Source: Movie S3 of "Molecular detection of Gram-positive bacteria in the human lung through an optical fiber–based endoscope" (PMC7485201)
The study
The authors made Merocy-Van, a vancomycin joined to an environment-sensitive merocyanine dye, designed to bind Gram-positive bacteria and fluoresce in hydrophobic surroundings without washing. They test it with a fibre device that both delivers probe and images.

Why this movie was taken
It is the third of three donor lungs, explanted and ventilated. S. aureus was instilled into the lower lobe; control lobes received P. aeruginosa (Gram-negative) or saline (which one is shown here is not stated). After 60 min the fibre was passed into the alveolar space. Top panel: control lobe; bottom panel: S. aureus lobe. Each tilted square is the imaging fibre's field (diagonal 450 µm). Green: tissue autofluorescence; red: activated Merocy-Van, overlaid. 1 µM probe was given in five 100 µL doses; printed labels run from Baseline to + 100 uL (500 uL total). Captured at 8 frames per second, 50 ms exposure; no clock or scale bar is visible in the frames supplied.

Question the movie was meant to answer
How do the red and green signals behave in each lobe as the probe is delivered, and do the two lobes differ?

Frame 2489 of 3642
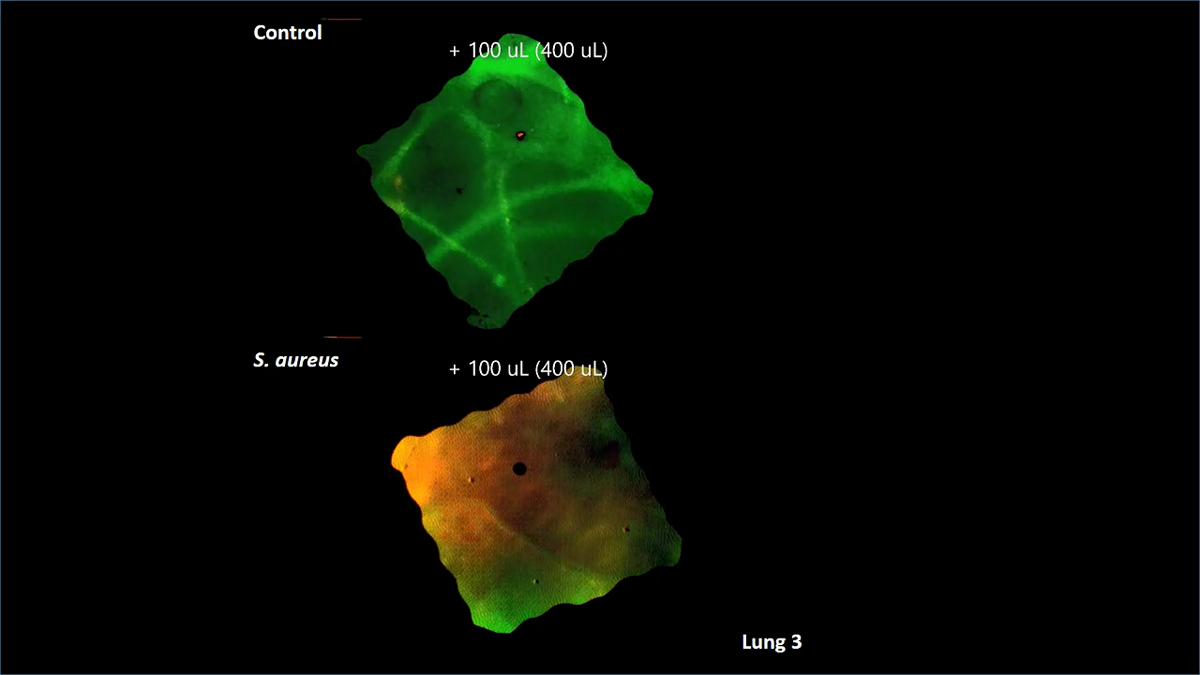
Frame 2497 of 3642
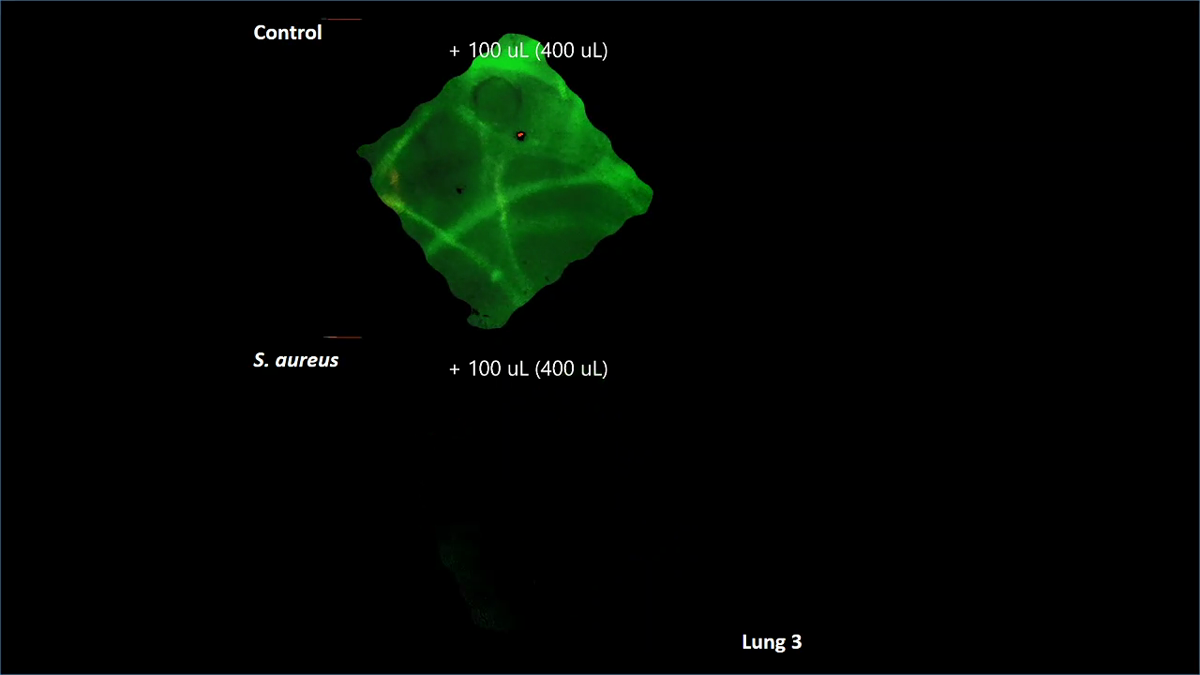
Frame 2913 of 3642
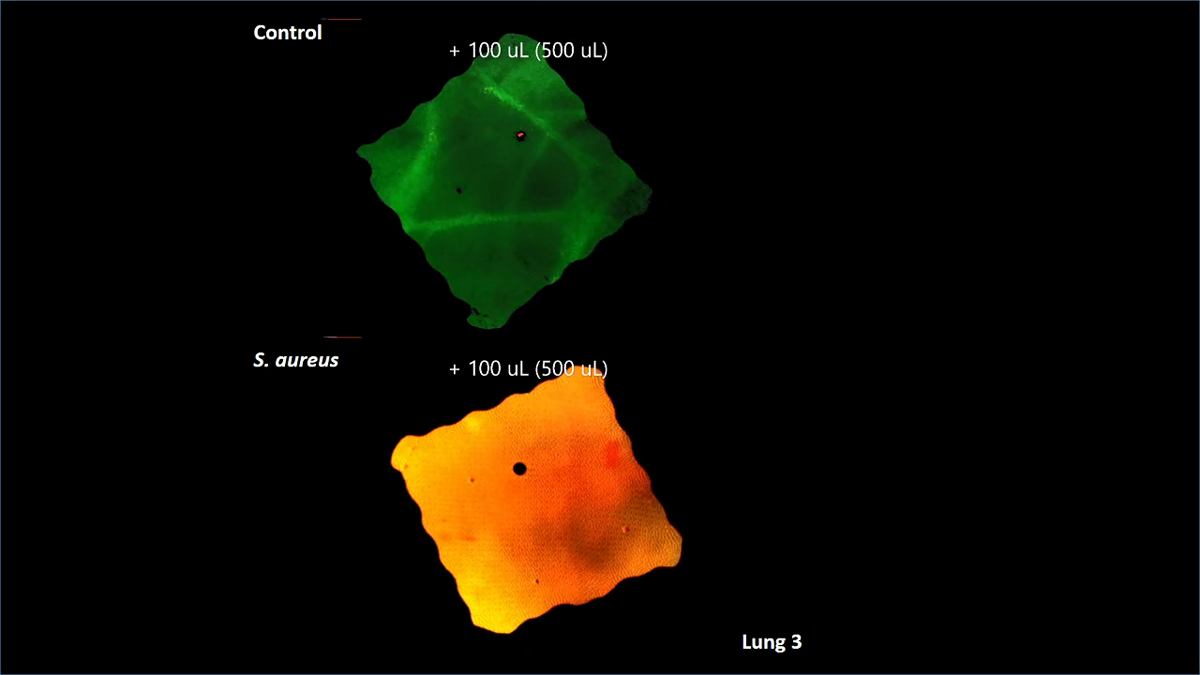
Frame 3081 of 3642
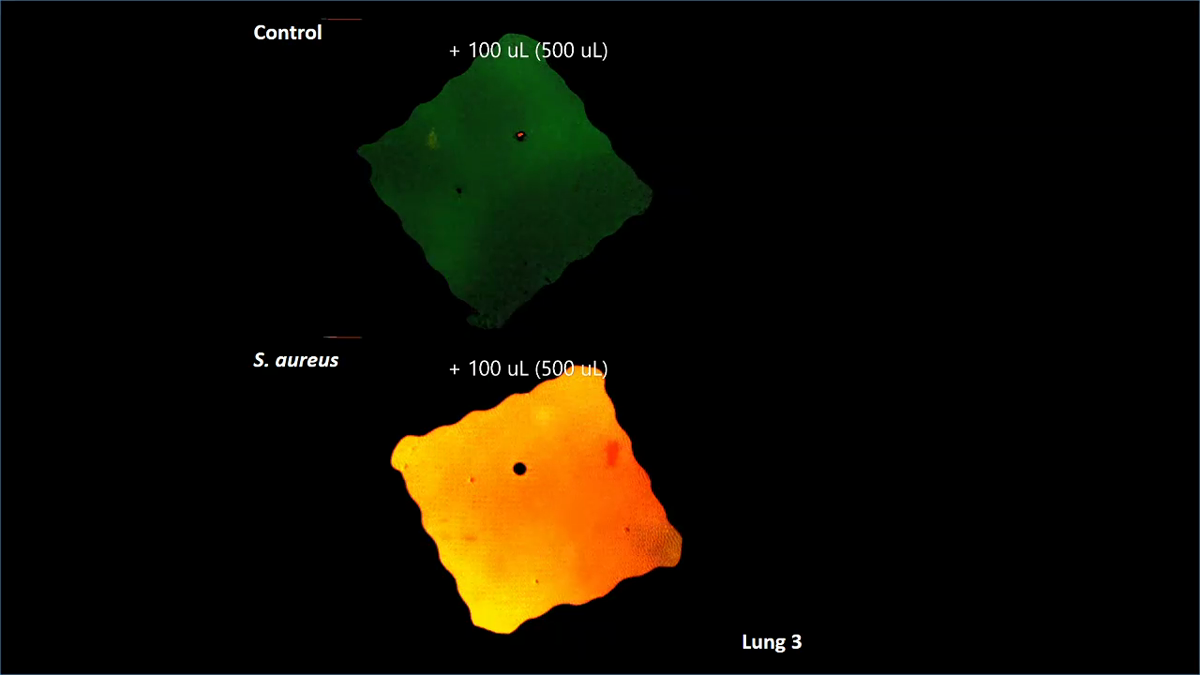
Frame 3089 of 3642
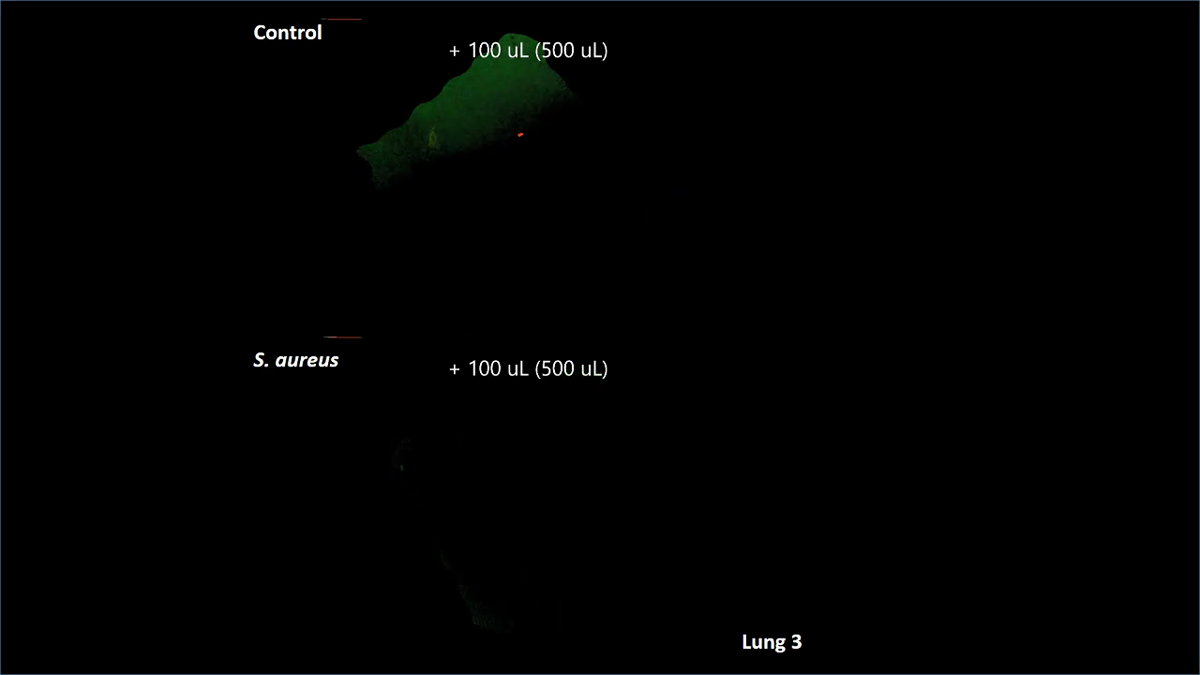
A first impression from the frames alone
The probe pattern is partly fixed to the fibre tip although tissue contact is repeatedly lost. Seen: Merocy-Van signal often starts or peaks at the same margin (1547, 1650, 1929, 2033, 2371, 2681). One neighbouring corner stays mainly autofluorescent in separate contacts and in two recordings (2062, 2165, 2371, 2681, 3299), with a boundary at nearly the same place in the field. Tissue that leaves and returns should not keep such a map. Inference: the delivery outlet may feed one side of the tip, one corner may press into tissue and exclude fluid, or exudate may cling to the side of the fibre. A simple film on the tip face is unlikely, because autofluorescence-only contacts occur (1521, 3196). Fixed uneven sensitivity alone fails too, because 1729 is strongest at the centre and the free corner fills by 3505. Delivery geometry could therefore shape a signal read as bacterial load.

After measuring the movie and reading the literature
Recurring probe pattern moves with returning tissue
In one recording the probe glow keeps favouring one side of the fibre's view, but over the stretch said to be most fixed the glow and the tissue's own light mostly shift together between contacts, by up to about 60 µm, as expected if the same patch of lung keeps coming back and not if the pattern were stuck to the fibre.

Untested first: no movie shows the fibre rotated at one site or a uniform dye, the supplementary images for this lung could not be opened, and red-to-green bleed was not removed.

The reader noticed that in the S. aureus lobe of Lung 3 the probe signal keeps favouring one margin while a neighbouring corner stays green, and proposed that the pattern belongs to the fibre tip, perhaps through the delivery outlet. The recurrence is real. Red maps of 11 contacts correlate at median 0.85, with rotated maps at or below -0.07, and Left is brightest in 98% of 244 red frames. Bottom has the lowest red/green ratio in 133 of 144 frames in the window, although the faintest red is at Right, and Bottom is bright in green before any probe.

The inference rests on the premise that tissue which leaves and returns should not keep such a map. It should, if the same tissue returns. Between 2052 and 2745 the red area, green strip and dark patch reappear after losses but displaced, and the red edge slides. Of 23 frame pairs from different contacts, 15 align in both colours at one non-zero shift, up to about 60 µm; 3 agree more weakly and 5 do not. This covers 5 of 6 contact pairs. None of 24 pairs with earlier frames does so. A pattern fixed to tip, light path or outlet would align at zero shift. That the cause is ventilation at 12 per minute is inference; no clean period was found.

Fixed red sensitivity is not enough: although Left exceeds Right in all but one unsaturated frame, the ratio runs from 0.67 to 33 and frame 1485 is nearly even. A film on the face is contradicted by contacts with almost no red. The two other lungs, with dark cores at the same positions, lack the map: r 0.01 and -0.04.

A weaker idea survives. At the 300 and 500 µL onsets red starts at Left; Lung 1 starts on that side, at another corner; Lung 2 does not. Fig. 3c shows both capillaries on one side of the bundle, but mirroring and device identity are unknown. Contacts 1429-2031 keep their Left bias at zero shift, and later ones saturate, so one-sided delivery stays possible at about 18%.

The text and Fig. 3 report only whole-field means and do not discuss the pattern. The nearest paper excluded segments with obvious alveolar movement for this kind of reason. Best read as a patchily stained site returning, and scored low.

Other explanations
1. Delivery outlet feeds one side. For: red starts at Left at the 300 µL onset (67 against 21/7/19 at frame 1422) and the 500 µL onset begins there too. Fig. 3c shows both capillaries beside one edge of the bundle, at a tilt like the movie's. Lung 1 starts on that side. Against: Lung 2 does not (0.78); Lung 1 starts at Bottom, not Left; mirroring and device identity unknown; frame 3270 is reversed. About 20-25% as a contributor to Lung 3 onset; under 10% as cause of the repeated boundary.
2. Fixed uneven red sensitivity. For: Left exceeds Right in 137 of 138 unsaturated frames, all but 3270. Against: the Left/Right ratio spans 0.67-33 (5-95%: 3.5-15); 1485 is nearly even (238/178/117/163); Lungs 1 and 2, with dark cores at the same positions, lack the map. A gain up to about 2-fold may add; as sole cause under 5%.
3. Film on the tip face. Against: Left red of 0.6-2.1 in three contacts and near zero in losses. Under 5%. Material on the side of the fibre is untested.
4. A corner pressed into tissue, excluding fluid. The green strip is seen to move with the pattern, so it is unlikely to be a fixed pressing corner. About 10%.
5. Display processing (background subtraction, core normalisation, contrast stretch) can sharpen borders but not move them.

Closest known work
PMC10530652 (opened), the nearest: simultaneous delivery and imaging in lung with a triple-lumen catheter; segments with obvious alveolar movement were excluded to be sure the imaged region was the dosed region. Same: tissue movement under the fibre as a confounder. Differs: no map in fibre coordinates, no registration across contacts. Left as new: only the measurement here that one patch returns shifted; no new biology.
PMC7485201 (opened): source paper; whole-field mean only.
PMC6485003 (opened): widefield lung fibre system; normalises each core to a brightfield image per channel, the standard remedy for fixed unevenness; no delivery geometry in the passages read.
PMC7610938 (catheter development): not in the open collection, not read.

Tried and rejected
Fine-texture correlation across losses gave only about 0.2 in most contact pairs, which goes against my reading. The same test also gave about 0.2 in the control lobe at lags of 63 frames or more, where walls visibly persist, so it had no power and was set aside. Its one high value (about 0.7, 2052-2171 to 2206-2255) led to the coarser registration in a check.
Breath-phase locking: no clean peak in the control lobe, irregular loss intervals.
Top-corner values for Lungs 1 and 2 in a check were affected by my crop and the labels; a check left those rows out.
Handedness of Fig. 3c against the movie outline: compatible by eye, not decisive.
Not run: registration of green outside the red area, to exclude bleed; fibre rotation and uniform dye (need new experiments).

